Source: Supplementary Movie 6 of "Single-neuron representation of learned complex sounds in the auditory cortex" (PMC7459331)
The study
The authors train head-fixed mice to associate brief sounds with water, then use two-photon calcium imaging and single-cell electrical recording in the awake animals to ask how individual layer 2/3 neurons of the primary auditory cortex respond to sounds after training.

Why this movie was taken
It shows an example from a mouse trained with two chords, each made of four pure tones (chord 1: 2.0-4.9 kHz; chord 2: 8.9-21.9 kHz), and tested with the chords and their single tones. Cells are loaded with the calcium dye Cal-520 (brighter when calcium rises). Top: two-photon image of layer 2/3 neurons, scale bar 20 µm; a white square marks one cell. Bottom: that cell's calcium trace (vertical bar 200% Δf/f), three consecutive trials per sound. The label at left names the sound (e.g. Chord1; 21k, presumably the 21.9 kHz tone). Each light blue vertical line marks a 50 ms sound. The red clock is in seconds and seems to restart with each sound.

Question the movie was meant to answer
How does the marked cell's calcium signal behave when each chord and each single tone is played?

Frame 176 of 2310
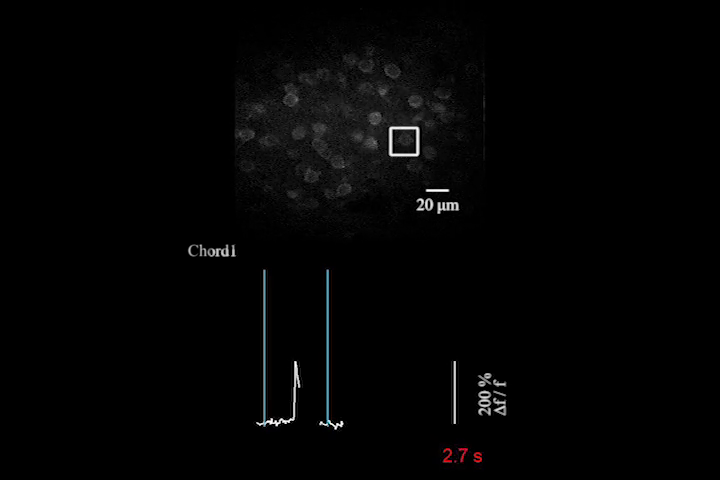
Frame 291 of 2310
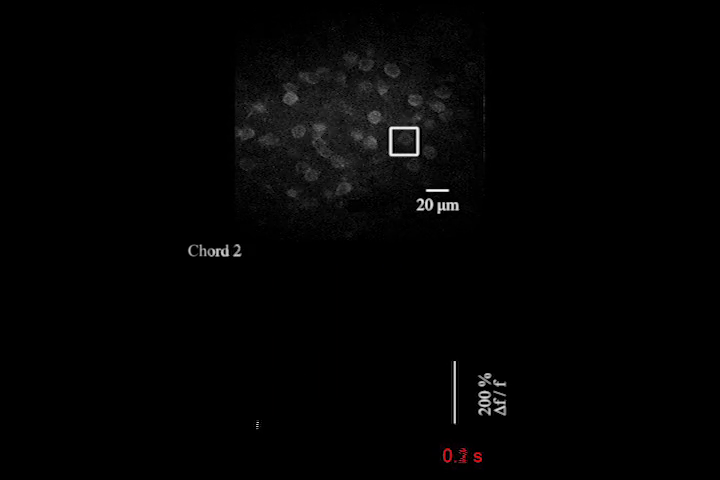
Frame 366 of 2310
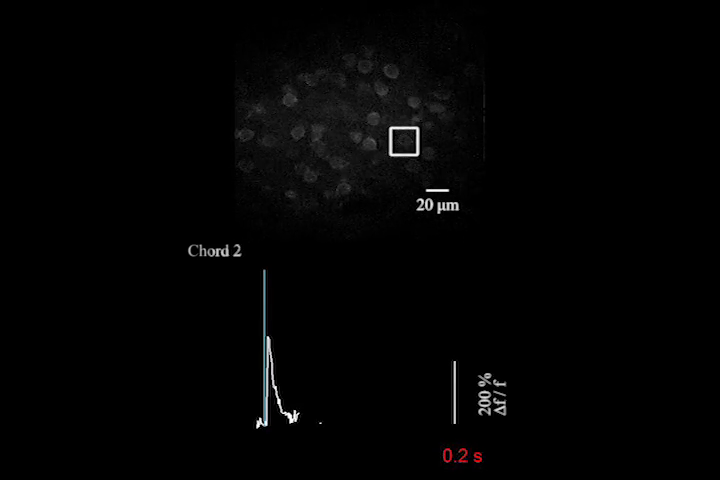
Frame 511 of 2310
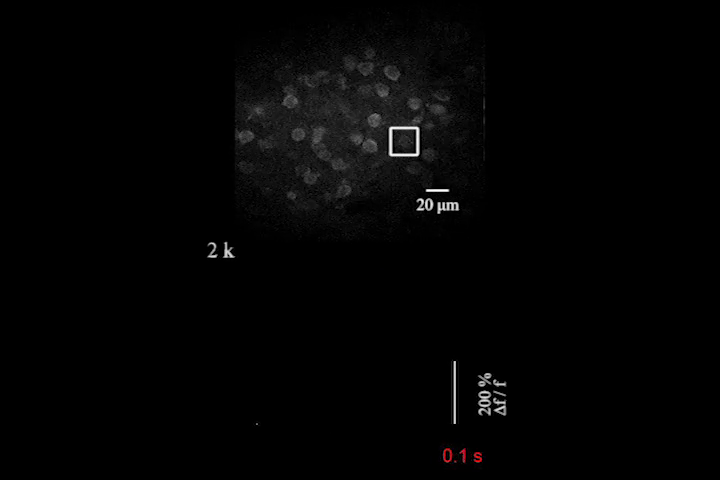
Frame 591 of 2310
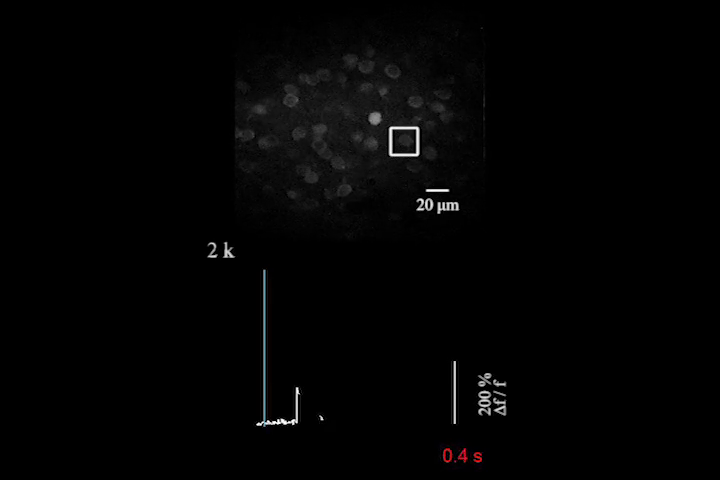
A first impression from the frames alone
Unprompted bursts cluster about 3-4 s after a sound instead of scattering through the trial. Seen: large late jumps occur about 3-4 s after the sound in chord 1 trial 1 (~frame 130), 2k trial 1 (~585), 3.6k trial 3 (~1185), 12k trial 3 (~1850), 16k trial 3 (~2075) and 21k trial 1 (~2155). One of about 60% comes near 2 s (2k trial 3), plus a small blip near 2 s (21k trial 3). No clear burst onset falls in the roughly 1 s shown before any sound. Inference: firing spread evenly over the window would rarely pile up this way. Possible causes are a slow network rebound, reward expectation after an unrewarded sound, movement, or suppression just after each sound. The pattern was noticed after the fact, events are few, and the movie is a chosen example.

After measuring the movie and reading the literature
Late bursts are mostly shared, loosely sound-timed events
In a trained mouse, one auditory-cortex cell fired six late bursts about 3-4 seconds after sounds, but four of the six came when several neighbouring cells were also becoming active and similar bursts happened outside the shown windows, so they look more like ordinary shared spontaneous activity than a timed delayed signal.

What could not be tested comes first: this movie has no licking or pupil video, no silent trials, and hides the gaps between trials. The cause of the late bursts, and whether the sound suppresses activity, therefore stay untested.

The late bursts are real: 6 in 27 trials, 2.9-3.7 s after the sound, in 6 of 9 sounds and never twice for one sound. The boxed cell brightens in the raw image where this was checked, and Fig. 6b plots what appears to be the same cell with the same late events. None begins in the shown second before a sound.

The claim that they cluster instead of scattering is weaker. Two of 27 trials (2k trial 2, 8.9k trial 3) open on a decaying signal, so bursts also occurred in the hidden gaps. At the observed rate, none in 27 s of pre-sound time is unremarkable. The pile-up has P between 0.003 and 0.04, all post hoc.

The neighbouring cells tell more. In 4 of the 6 late-burst trials, 7-13 distant cells also became active late; the mean is 6.7 against 1.3 in other trials (P = 0.001; 0.005 without neuropil subtraction). The other two bursts, 2k and 3.6k, were nearly solitary, and 4 of 21 other trials had 4-5 cells active without a marked burst. Across the field, onsets are scarce about 1-2 s after the sound (9) and then return (54 and 49). That window was chosen after looking: corrected P is 0.004-0.19, below 0.05 in 6 of 9 settings. A late excess alone is not significant (P = 0.06-0.13), and the baseline before the sound is too short to show that the lull is a drop.

My reading (inference, about 55%) is that the marked cell joins ordinary shared spontaneous events. Movement or licking may drive some: 12k trial 3 shows whole-field brightening with a small image shift.

One proposed cause fails. The tones were not unrewarded: water was always delivered on the corresponding spout, at random 5-10 s intervals.

The timing does not repeat in the one testable movie: in Movie 5 another bursting cell has one clear late event near 6 s. Movie 4 is too short and Movie 3 has no imaging.

The nearest known paper, from the same lab, reports spontaneous bursts in this cell class at 0.025 Hz, range 0-0.0775; this cell's 0.05-0.06 Hz fits. What is left as new is the shared activity and a possible lull, in one field of one mouse.

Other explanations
(a) Movement, licking or arousal driving the field, about 24%. For: 12k t3 shows neuropil 20.8 to 28.2 with shift 0.4 to 0.8 px; water follows every tone and stays on the spout; late licking after a pure tone in 1 of 5 trials of Movie 3. Against: no behaviour in this movie; shifts small; slow within-trial drift gives a U-shaped shift profile anyway. Cannot be separated from the best explanation.
(b) Chance scatter of a few bursts in a chosen example, about 14%. For: post hoc, seven events, P 0.003-0.04, late population excess not significant. Against: the field-wide lull.
(c) A genuinely timed response or rebound at 3-4 s, about 6%. For: six onsets within 2.94-3.71 s. Against: only 6 of 27 trials, none in 3 of 9 sounds, never twice for one sound; population late excess P = 0.06-0.13; gap bursts; not seen in Movie 5.
(d) Reward expectation after an unrewarded sound, about 1%. Methods say water was always delivered with the test tones.
(e) Drawing or movie artefact, below 1%: raw pixels and Fig. 6b agree.

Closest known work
Nearest: PMC10703882 (opened by passages): same lab and task; holistic bursting cells fire spontaneous bursts at 0.025 Hz (IQR 0-0.0775), no different from other cells. Same: spontaneous bursts in this cell class. Left as new here: coincidence with neighbours (4 of 6 bursts) and a possible lull after the sound, both in one field.
PMC9534770 (opened): awake mouse auditory cortex L2/3 has ongoing population events distinct from evoked ones; no post-sound timing in the passages read.
PMC4537103 (opened): late V1 depolarisation after a flash, peak 0.4-2 s; visual, naive animals, earlier.
PMC7431571 (abstract opening only): post-stimulus activity in marmoset auditory cortex lasting hundreds of ms.
PMC13326863 (abstract opening only): spontaneous and sound-evoked movements shape auditory cortex activity; supports rival (a).
Searches for seconds-long suppression after brief sounds gave no direct match; not exhaustive.

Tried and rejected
First-pass counting gave a huge peak at 0-0.5 s; rejected as trial-switch blending and contrast jumps, so later counts drop the first 0.55 s. Trace detection fired on every blue sound line; ignored. Positive control: the first detector found all three chord 2 responses and the known late bursts in the marked cell, but also called a false event at 0.27 s in 2k t3 and 8.9k t3. A late population excess was tested and not found significant (P = 0.06-0.13). The mean soma dip was not used as proof because neuropil dips similarly. The image-shift minimum at 2-3 s was not used: centring on each trial's median with slow drift would produce it. Movement as sole cause could not be tested.

